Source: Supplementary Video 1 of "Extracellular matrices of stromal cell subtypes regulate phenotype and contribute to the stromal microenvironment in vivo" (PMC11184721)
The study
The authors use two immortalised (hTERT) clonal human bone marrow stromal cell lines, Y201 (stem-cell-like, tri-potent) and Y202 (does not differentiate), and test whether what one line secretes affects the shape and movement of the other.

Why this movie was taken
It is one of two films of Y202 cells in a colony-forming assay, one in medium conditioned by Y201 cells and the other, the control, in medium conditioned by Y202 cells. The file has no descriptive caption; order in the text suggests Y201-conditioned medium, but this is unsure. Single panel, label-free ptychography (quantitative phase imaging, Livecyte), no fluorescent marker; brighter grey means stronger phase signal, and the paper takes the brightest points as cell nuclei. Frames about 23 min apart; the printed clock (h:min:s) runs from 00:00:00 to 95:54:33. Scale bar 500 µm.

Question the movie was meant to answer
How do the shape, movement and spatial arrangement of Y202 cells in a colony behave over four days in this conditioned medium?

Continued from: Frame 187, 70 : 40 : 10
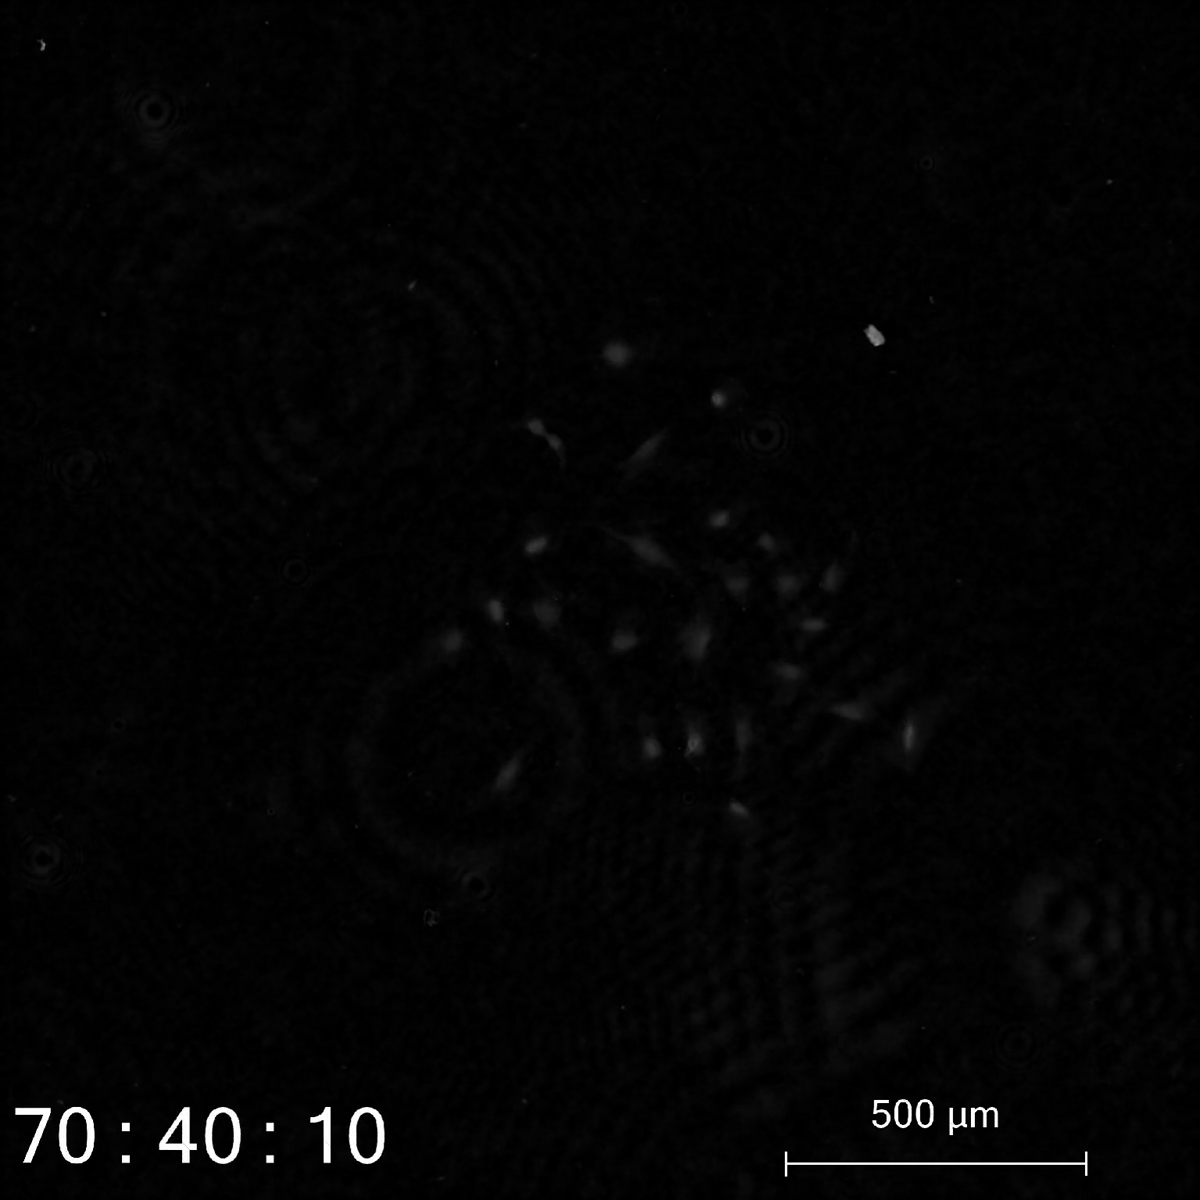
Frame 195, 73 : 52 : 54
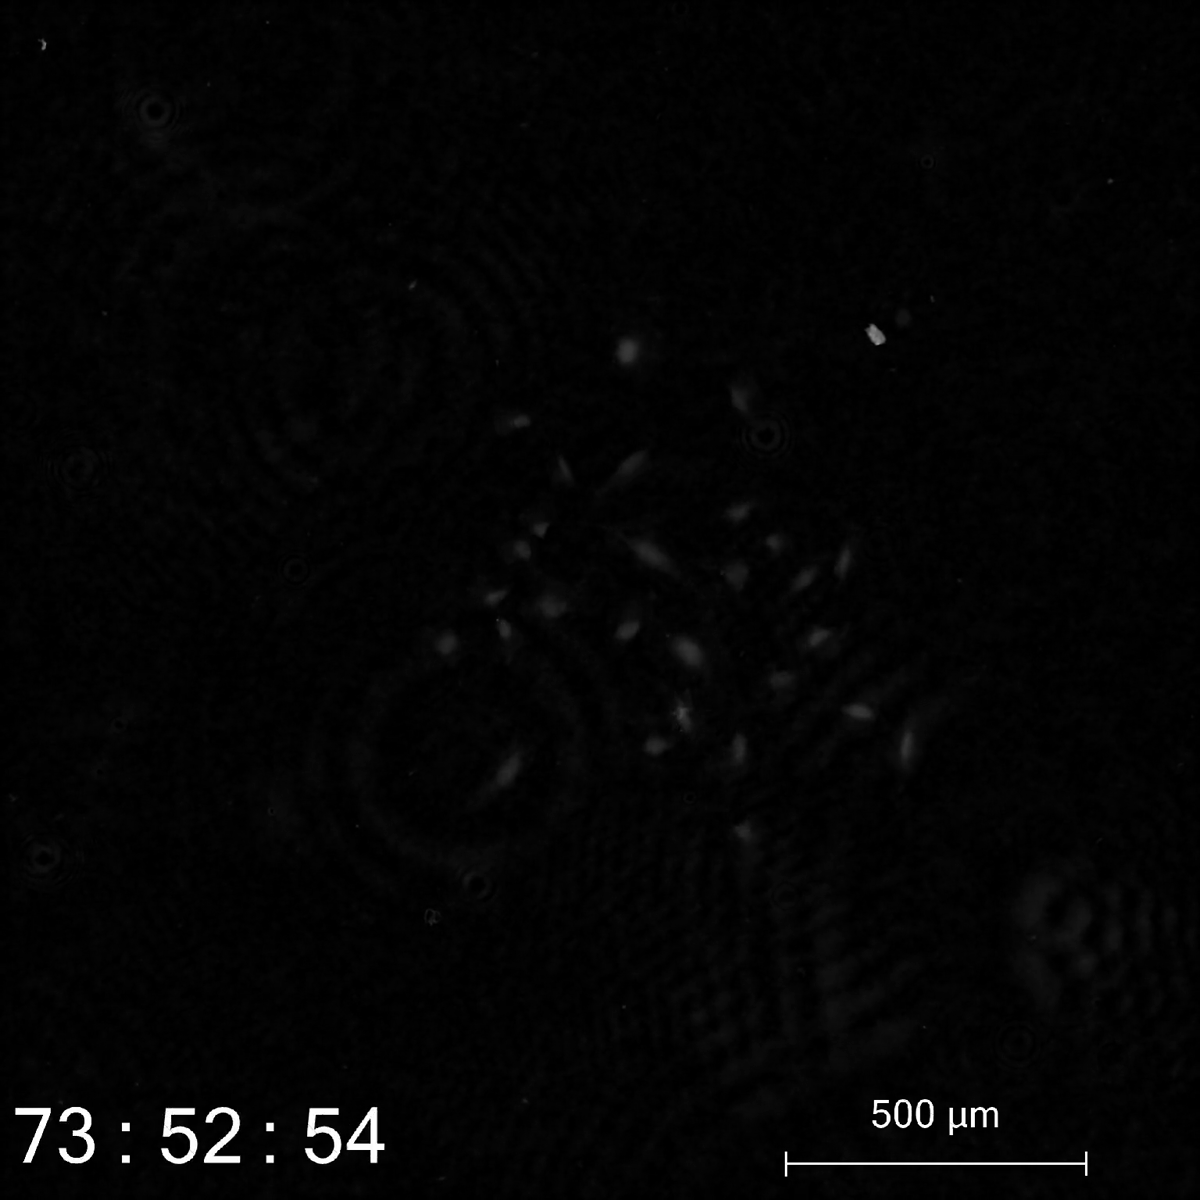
The colony is still in its third round of division, and two more splits take it from twenty-six cells to twenty-eight. One cell on the flank nearest the former loner's descendants is compact and bright at 71 h 07 min and a pair 28 minutes later. A neighbour is round by 72 h 02 min, and is a pair 28 minutes after that. With the earlier linked pair, three divisions on this flank fall within about two and a half hours. The first and last mothers are sisters, with cycles of about 22 and 24 hours; the middle one is the former loner's granddaughter, with a 25-hour cycle. Family therefore explains part of the timing, and similar cycle length or local conditions the rest. Both new pairs lie roughly along their mother's former long axis and end about 50 µm apart.

The earlier linked sisters lose their strand and reach about 110 µm. The compact daughter behind the faint fan flattens and moves about 40 µm into it, supporting a lamellipodium; its spindle-shaped sister is now about 215 µm away.

The inner daughter that inherited the granular clump looks granular, then spiky, while shifting about 50 µm. The spikes are mostly this old material draped over a small, moving cell, so they are weak evidence of stress.

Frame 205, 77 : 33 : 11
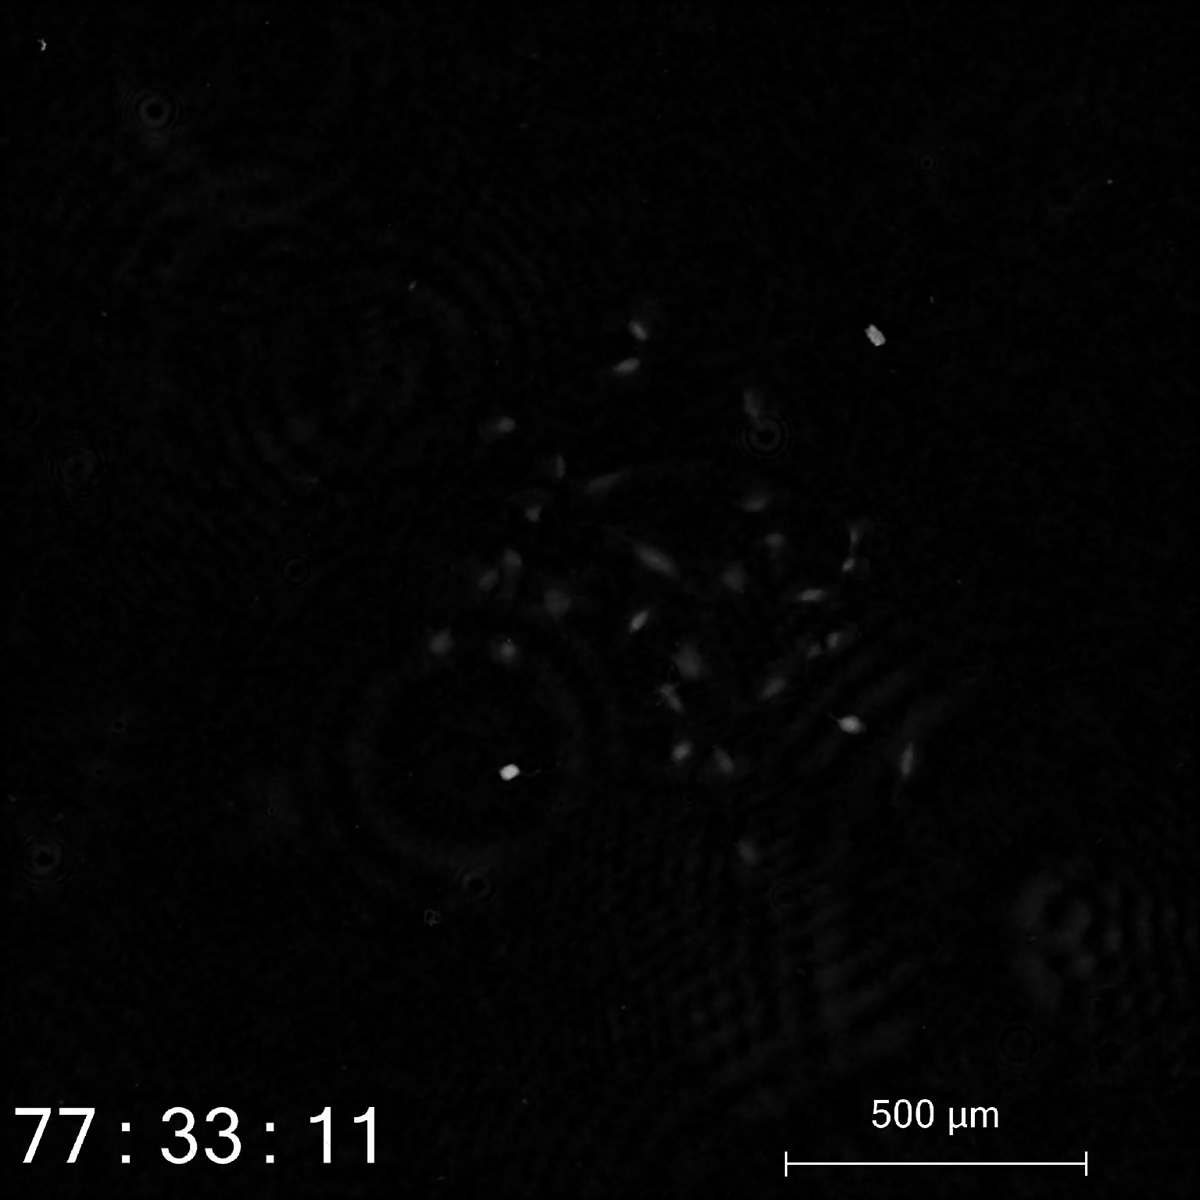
The colony continues its third round of division: three more cells split, giving thirty-one, and two others are probably entering mitosis. The cell at one tip and one on the flank away from the former loner are pairs by 75 h 43 min, when a spindle on the same flank is brightening; it is a strand-linked pair by 76 h 10 min. The two flank mothers are sisters, each with a cycle of about 24 hours, and both divide within about 25° of the previous long axis. The tip cell was too round to test that rule; it is one of the slow cells of the first burst, dividing about 42 hours after birth and ten hours after its own sister.

An elongated edge cell rounds up within 28 minutes, probably as it releases adhesions and stiffens its actomyosin cortex. Another flank cell is compact and bright.

This round now spans about twelve hours, against about five for each of the earlier bursts. It mixes late daughters of the first burst with daughters of the second, so colony-wide synchrony is fading even though many sisters still divide together.

The inner cell carrying the granular clump stays attached and moves about 35 µm without breaking up, so there is no sign that it is dying.

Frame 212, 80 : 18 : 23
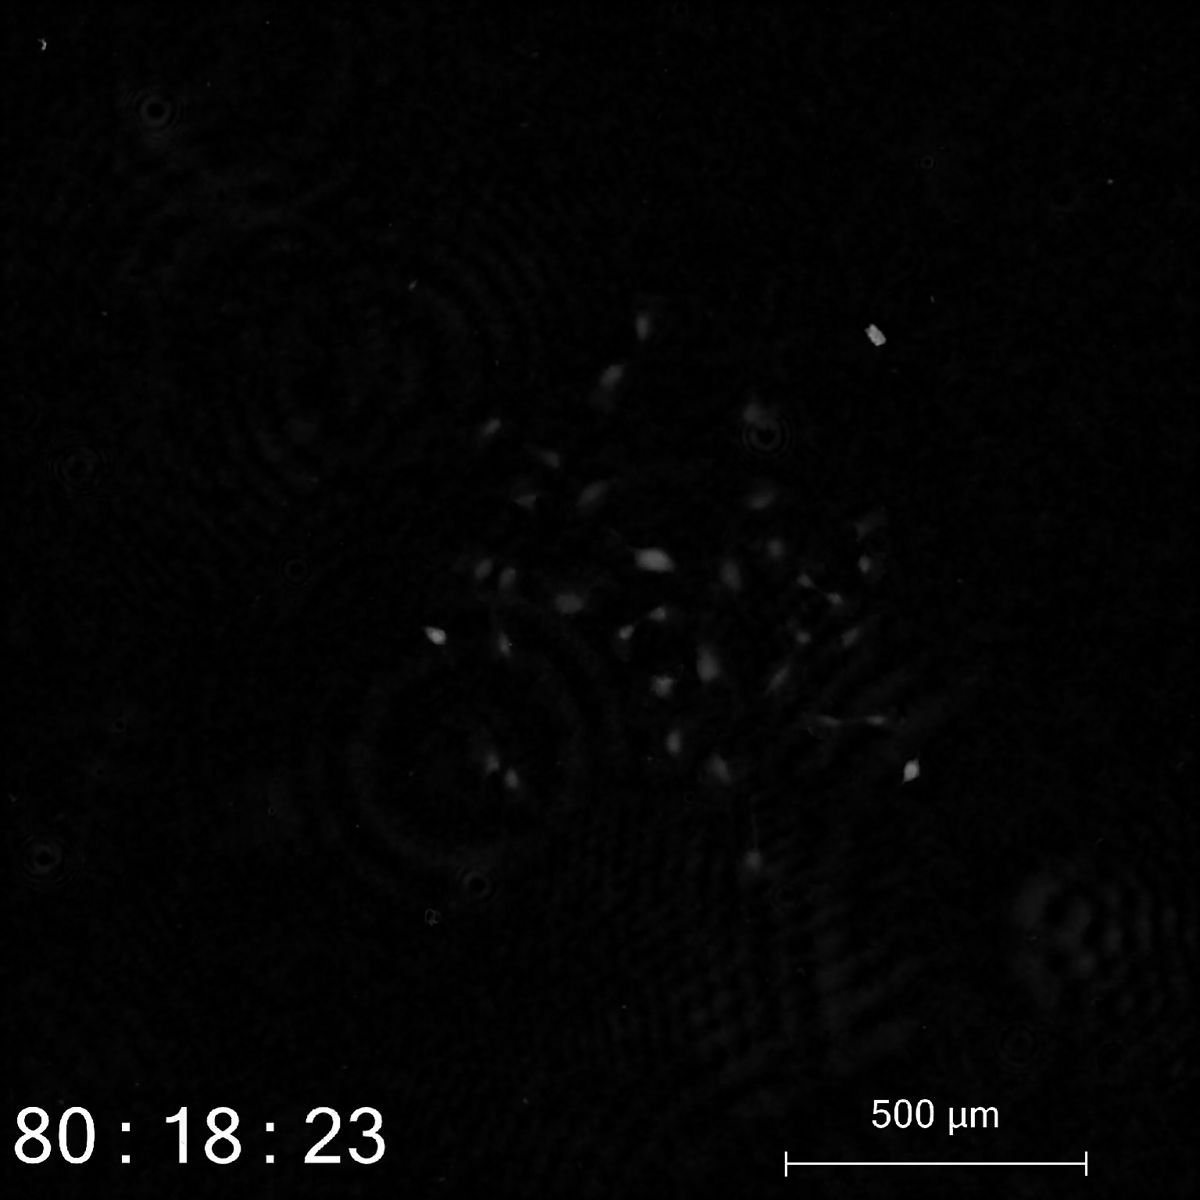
The colony's proliferation quickens: four cells divide within about an hour, taking it from thirty-one to thirty-five, and three more are probably entering mitosis. The two rounded cells were indeed mitotic, since both are tight pairs by 78 h. A spindle on the flank away from the former loner follows 28 minutes later, and an inner spindle by 78 h 55 min, after shortening and thickening. These last two are sisters about 240 µm apart, yet they divide within half an hour of each other after about 31 hours, which favours inherited timing over local contact.

All four are daughters of the second round, so this is not yet a fourth: their cycles of 27 to 32 hours are longer than the 17 to 19 hours of their own mothers.

The inner and two flank divisions lie within about 25° of the mother's long axis, but the edge cell of the former loner's line splits roughly 50° off it. The first flank sisters reach about 80 µm apart while still strand-linked, so traction outpaces final separation.

Between 79 h 50 min and 80 h 18 min, a central spindle and two edge cells become compact and bright. They lie far apart, so a shared local trigger seems unlikely.

The granule-carrying cell remains attached and intact. The outermost tip cell trails a thin process toward the colony while edging outward, suggesting slow rear release.

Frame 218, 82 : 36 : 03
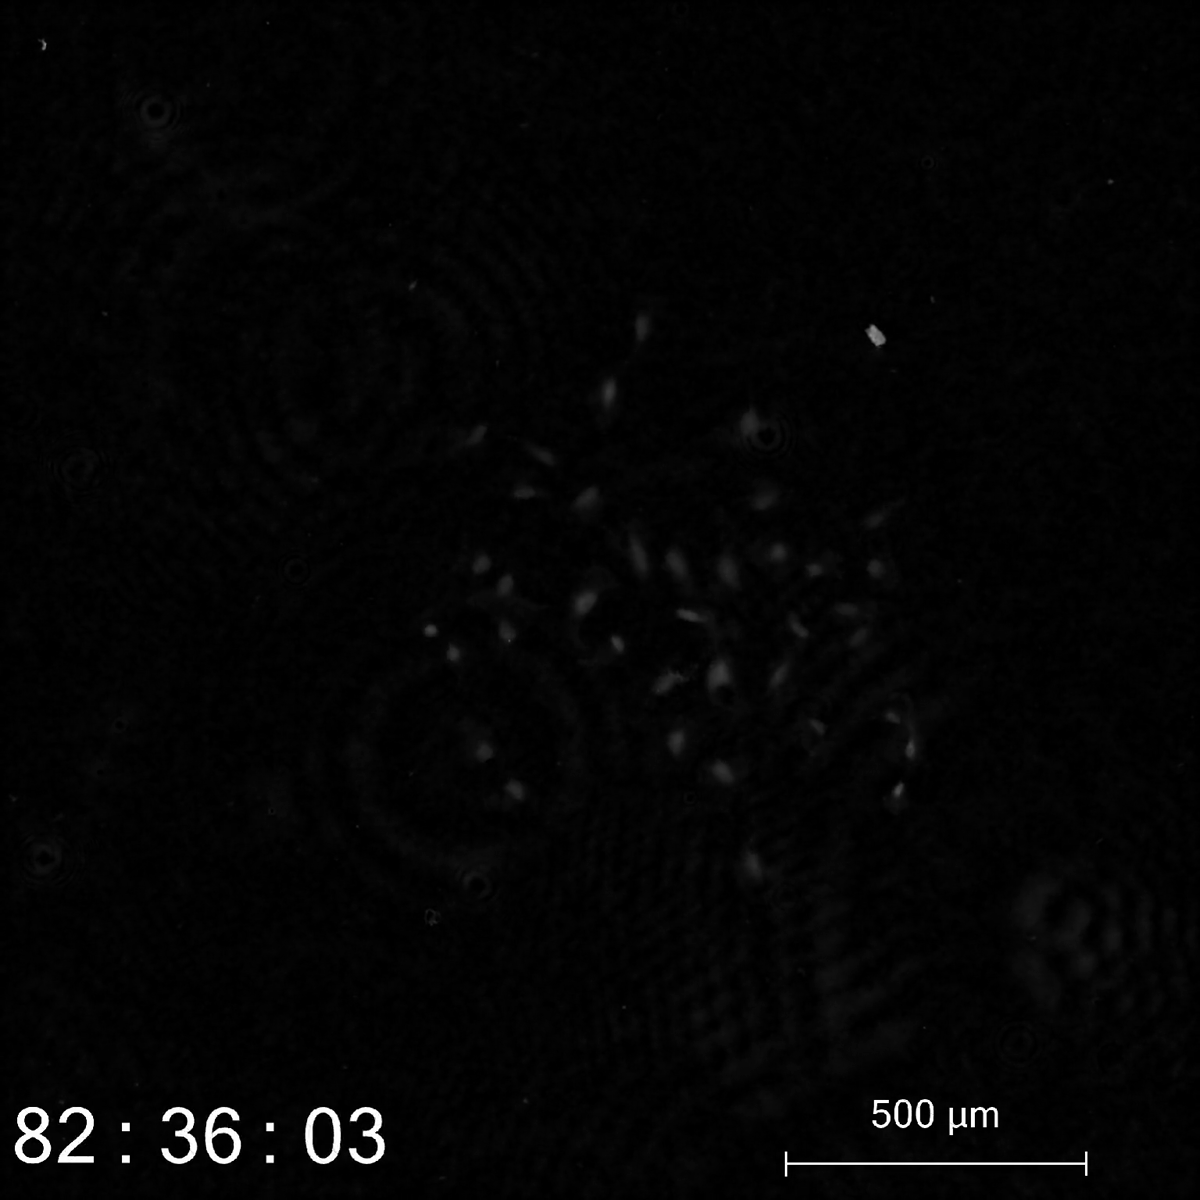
The colony completes three divisions almost simultaneously, rising from thirty-five cells to thirty-eight, then pauses. The central spindle and two edge cells were indeed in mitosis: all three are pairs by 80 h 46 min, less than an hour after they began to brighten. No other cell rounds up by the end. The coincidence is probably chance, because their cycles differ widely, about 47, 33 and 29 hours. The central mother belongs to the first burst, and its sister divided fifteen hours earlier, so some sisters drift far apart in timing.

Only one of these three follows the long-axis rule well. The central pair forms about 35° off its mother's axis, and one edge pair lies across the shape its mother had before rounding. The axis does not fix the daughters' later shape either: the central sisters dim within 28 minutes, then lengthen across the division axis and lie side by side about 60 µm apart, as if each rebuilds its own polarity. The other edge pair stretches to about 75 µm, its inner daughter extending toward an older flank cell in a curved, end-to-end chain. Such contact could be transient.

Older sisters keep dispersing: the inner pair reaches about 130 µm, and the strand-linked flank pair, now about 125 µm apart, has lost its visible link.

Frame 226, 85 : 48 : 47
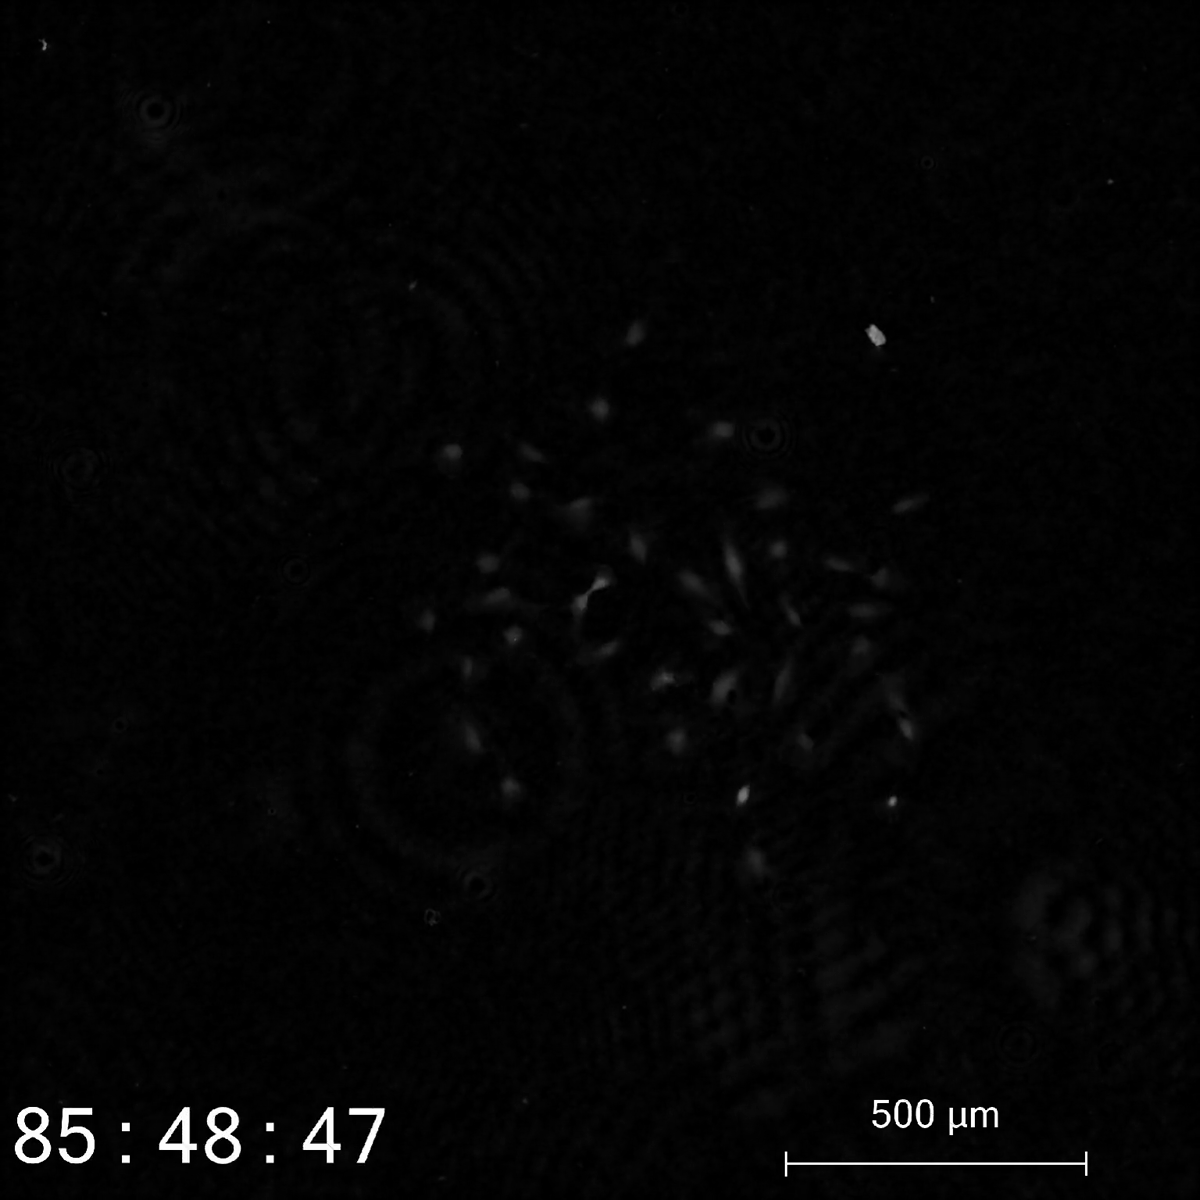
The colony resumes dividing after its brief pause, though only one cell splits, taking it from thirty-eight to thirty-nine. This inner cell is still flat at 84 h 26 min but a bright, tight pair 55 minutes later, then dims into two strand-linked daughters about 50 µm apart. They lie along its previous long axis, and a fine process persists beside the pair, fitting the idea that retained adhesions or retraction fibres hold the orientation. An edge cell shifts about 50 µm outward and becomes compact and bright, probably in mitotic rounding, but has not divided.

Recent sisters keep separating: the central pair from about 60 to 115 µm, and the two edge pairs to roughly 105 and 125 µm. In the latter, the inner daughter stays end to end with the older flank cell for three hours, so that contact is not very brief. Its outer sister remains small and bright, probably slow to respread, as with an earlier daughter.

